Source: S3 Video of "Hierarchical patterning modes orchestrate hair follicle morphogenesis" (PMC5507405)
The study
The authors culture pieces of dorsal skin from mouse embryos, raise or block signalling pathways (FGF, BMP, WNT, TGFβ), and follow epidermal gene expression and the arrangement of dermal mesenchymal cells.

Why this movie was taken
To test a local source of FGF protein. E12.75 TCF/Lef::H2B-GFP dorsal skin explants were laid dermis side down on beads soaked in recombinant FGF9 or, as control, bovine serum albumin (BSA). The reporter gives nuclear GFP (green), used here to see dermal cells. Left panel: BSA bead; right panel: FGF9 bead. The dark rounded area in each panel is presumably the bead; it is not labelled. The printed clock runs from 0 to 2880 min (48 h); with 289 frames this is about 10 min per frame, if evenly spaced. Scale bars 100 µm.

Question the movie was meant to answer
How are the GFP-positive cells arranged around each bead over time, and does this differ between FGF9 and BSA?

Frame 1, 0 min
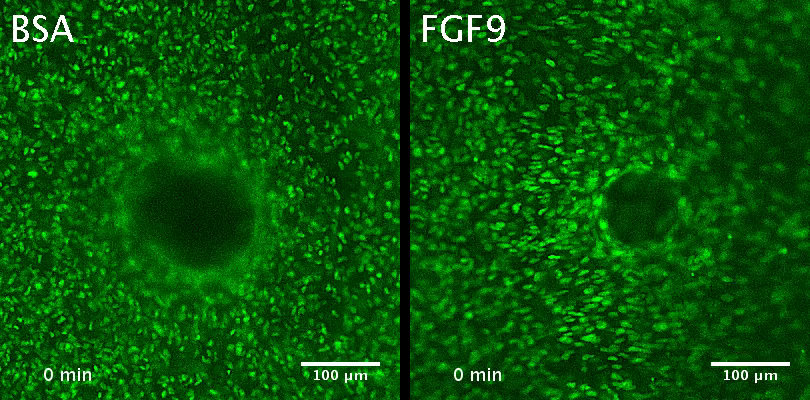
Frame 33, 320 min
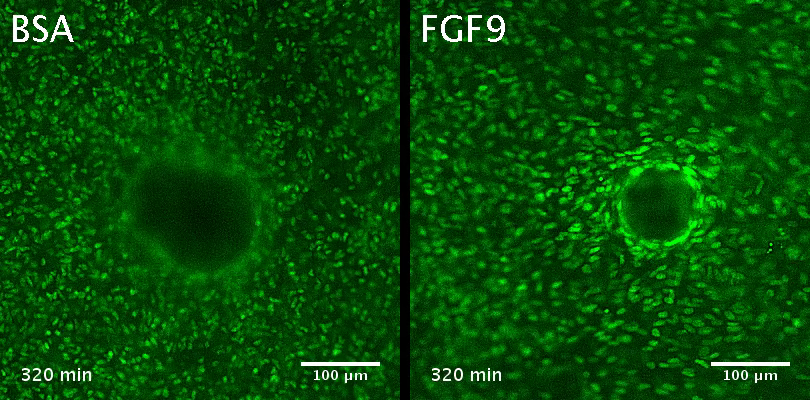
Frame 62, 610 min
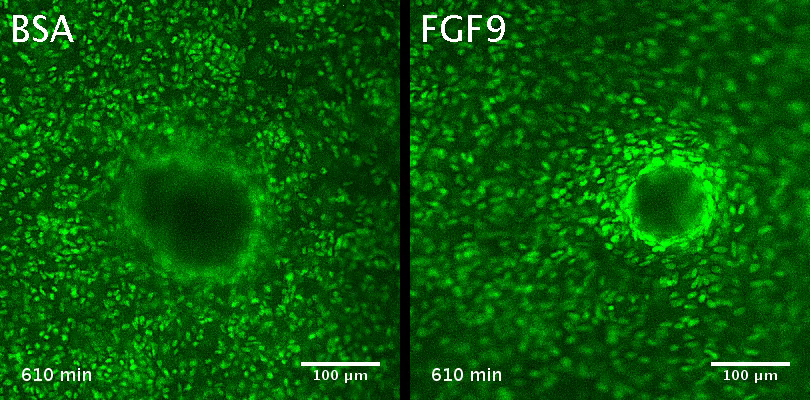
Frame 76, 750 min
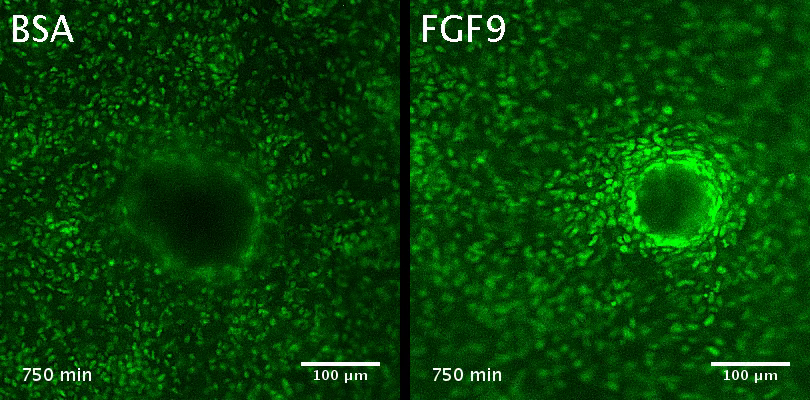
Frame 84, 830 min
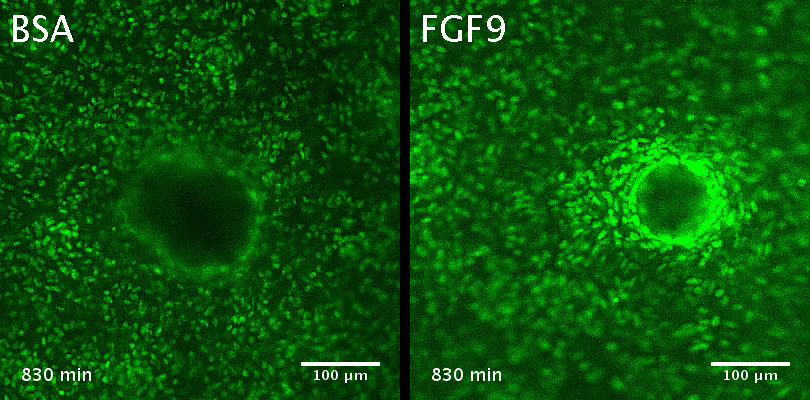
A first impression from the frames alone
A local FGF9 source gathers dermal cells into a dense layered collar within hours, independently of the endogenous condensates. The FGF9 rim closes by about 110–160 min and becomes a multilayered sheath by 610 min, with measured net approach of surrounding nuclei. The BSA bead gains no such layer. FGF ligands are known to promote dermal condensation, so the direction is expected. The speed, and the formation away from any visible condensate, suggest that FGF protein is enough to place an aggregate. Attraction and raised motility with retention remain unresolved. There is one bead per condition, and the starting arrangements are unequal.

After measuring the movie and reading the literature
FGF9 bead gathers skin cells; already published
In cultured embryonic mouse skin, dermal cells build a thickening collar around one bead soaked in the growth factor FGF9 but hardly around one control bead; this is the result the movie was published to show, and the first hours are confounded by a focus shift and by cells streaming across the field.

Cause and mechanism cannot be tested here: there is one FGF9 bead and one albumin bead, no receptor block and no division label.

What is seen is a collar of dermal nuclei around the FGF9 bead. By 1080 min it is at least 20 µm wide in 19 of 24 sectors, against 0 of 24 around the albumin bead; median width grows from 8 to 38 µm, against 1 to 5 µm. For the first 12 h cells close on the FGF9 bead at about 1.5 µm/h with all sides weighted equally, and the albumin bead shows none. In the first 6 h four of four sham centres elsewhere in the FGF9 panel show no convergence.

Several results narrow the first reader's account. Closure of the rim at 110-160 min coincides with the right side of the field coming into focus, and most of the rim exists in the first frame. After about 12 h, inflow next to the bead is no longer distinguishable from the albumin bead or from two sham centres. Counts of nuclei beside the bead level off early, partly because they overlap. The whole field streams right; cells left of the bead approach in 183 of 202 two-hour windows, but on the right in only 41 of 132. Yet the collar is widest on the right, so simple piling on the upstream side does not explain it either. The albumin bead gains a thin rim after the claimed window.

The biology is already in print. The source paper describes accumulation at FGF9 but not albumin beads and cites this movie. Fig 2F shows collars at 8 h on two large FGF9 beads, and Fig 7C,E measures the attracted area, raised by TGFβ2 and suppressed by its inhibitor. TGFβ2 beads also gather cells (Fig 6E). Biggs and colleagues report more cells within 15 µm of FGF20 and FGF9 beads after 3 h, using dermises, so speed and independence from epidermis are anticipated too. Chick skin behaves likewise. They also saw raised proliferation around FGF9 beads overnight, so late collar growth may include division (inference).

No other movie opened contains a bead; replication rests on the paper's stills.

Best reading: a genuine FGF9-dependent accumulation, as published, with early timing blurred by focus and attraction versus retention unresolved. What remains unpublished is a lopsided flow around one bead in a tilted explant, most likely creep of the tissue. Interest is low.

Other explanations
1. Early rim is tissue settling onto the bead or coming into focus. FOR: sharpness moves right over f1-25 as the right rim appears; rim largely present at f1; early width gain largest on the right. AGAINST: growth to 38 µm as focus worsens. About 65% that it contributes substantially before 160 min; 5% as the whole collar.
2. A tissue-scale stream piling cells against an obstacle. FOR: rightward flow, convergence upstream, right side receding. AGAINST: the collar is at least as wide downstream (right 49 µm, left 43, up 41, down 18 at f109), the reverse of simple upstream piling; other FGF9 beads have collars. About 20% as contributor, 5% as sole cause.
3. Division near the bead. FOR: FGF9 beads raise proliferation overnight in isolated dermis; late collar widening (28 to 38 µm, f84-109) while inner-ring inflow is weak. AGAINST: early growth accompanies measured approach. About 45% as late contributor; untested here.
4. More GFP per nucleus (TCF/Lef is a WNT reporter), or more out-of-focus light from depth. FOR: intensity rises while counts plateau. AGAINST: nuclear peak contrast near the bead is nearly flat, 45, 46, 50, though this is a filtered, display-scaled measure. About 25% as contributor.
5. Bead size or surface. FOR: BSA gains a thin late rim. AGAINST: it stays 8 µm wide. About 5%.

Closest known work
PMC5507405 (source; opened): same experiment, movie and conclusion.
PMC6107334 (Biggs et al. 2018; opened, passages read): nearest independent paper. FGF20 beads in isolated E13.0-13.5 dermis raise density 35% within 15 µm after 3 h (p=0.002; 9 beads), FGF9 beads similarly (p=0.033). Same direction and speed. Differs: fixed tissue, heparin beads, confocal; FGF9 overnight raised proliferation; transwell did not support chemotaxis.
PMC6383868 (Ho et al. 2019; opened, passages read): FGF9 beads gather mesenchyme in chick skin; bath FGF abolishes pattern. Differs: bird, 18-24 h.
PMC10553821 (opened, passages read): newly divided cells enter natural condensates more often; passages read had no FGF-bead assay.
Left as new: only the radial speeds and lopsided flow around one bead, which are descriptive.

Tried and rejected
My earlier suggestion that the collar fills mainly upstream was narrowed: per-side widths go against it. BSA bead edge fit was noisy (radius sd 6-10 px), so the BSA profile used a segmented boundary; a check and 34 widths use a circular ray search. Spot counts saturate in the dense collar. Subtracting mean far-field flow failed because far field lies mostly on one side; replaced by sector balance and sham centres. Sham centres with an empty sector (130,760; two BSA) were discarded. Divergence fits overlapping the bead interior are unreliable, especially BSA. Nuclear-size autocorrelation was not decisive on magnification. No duplicate frames by correlation. A step in FGF9 brightness at f148 (84.6 to 72.2) lies outside the window.

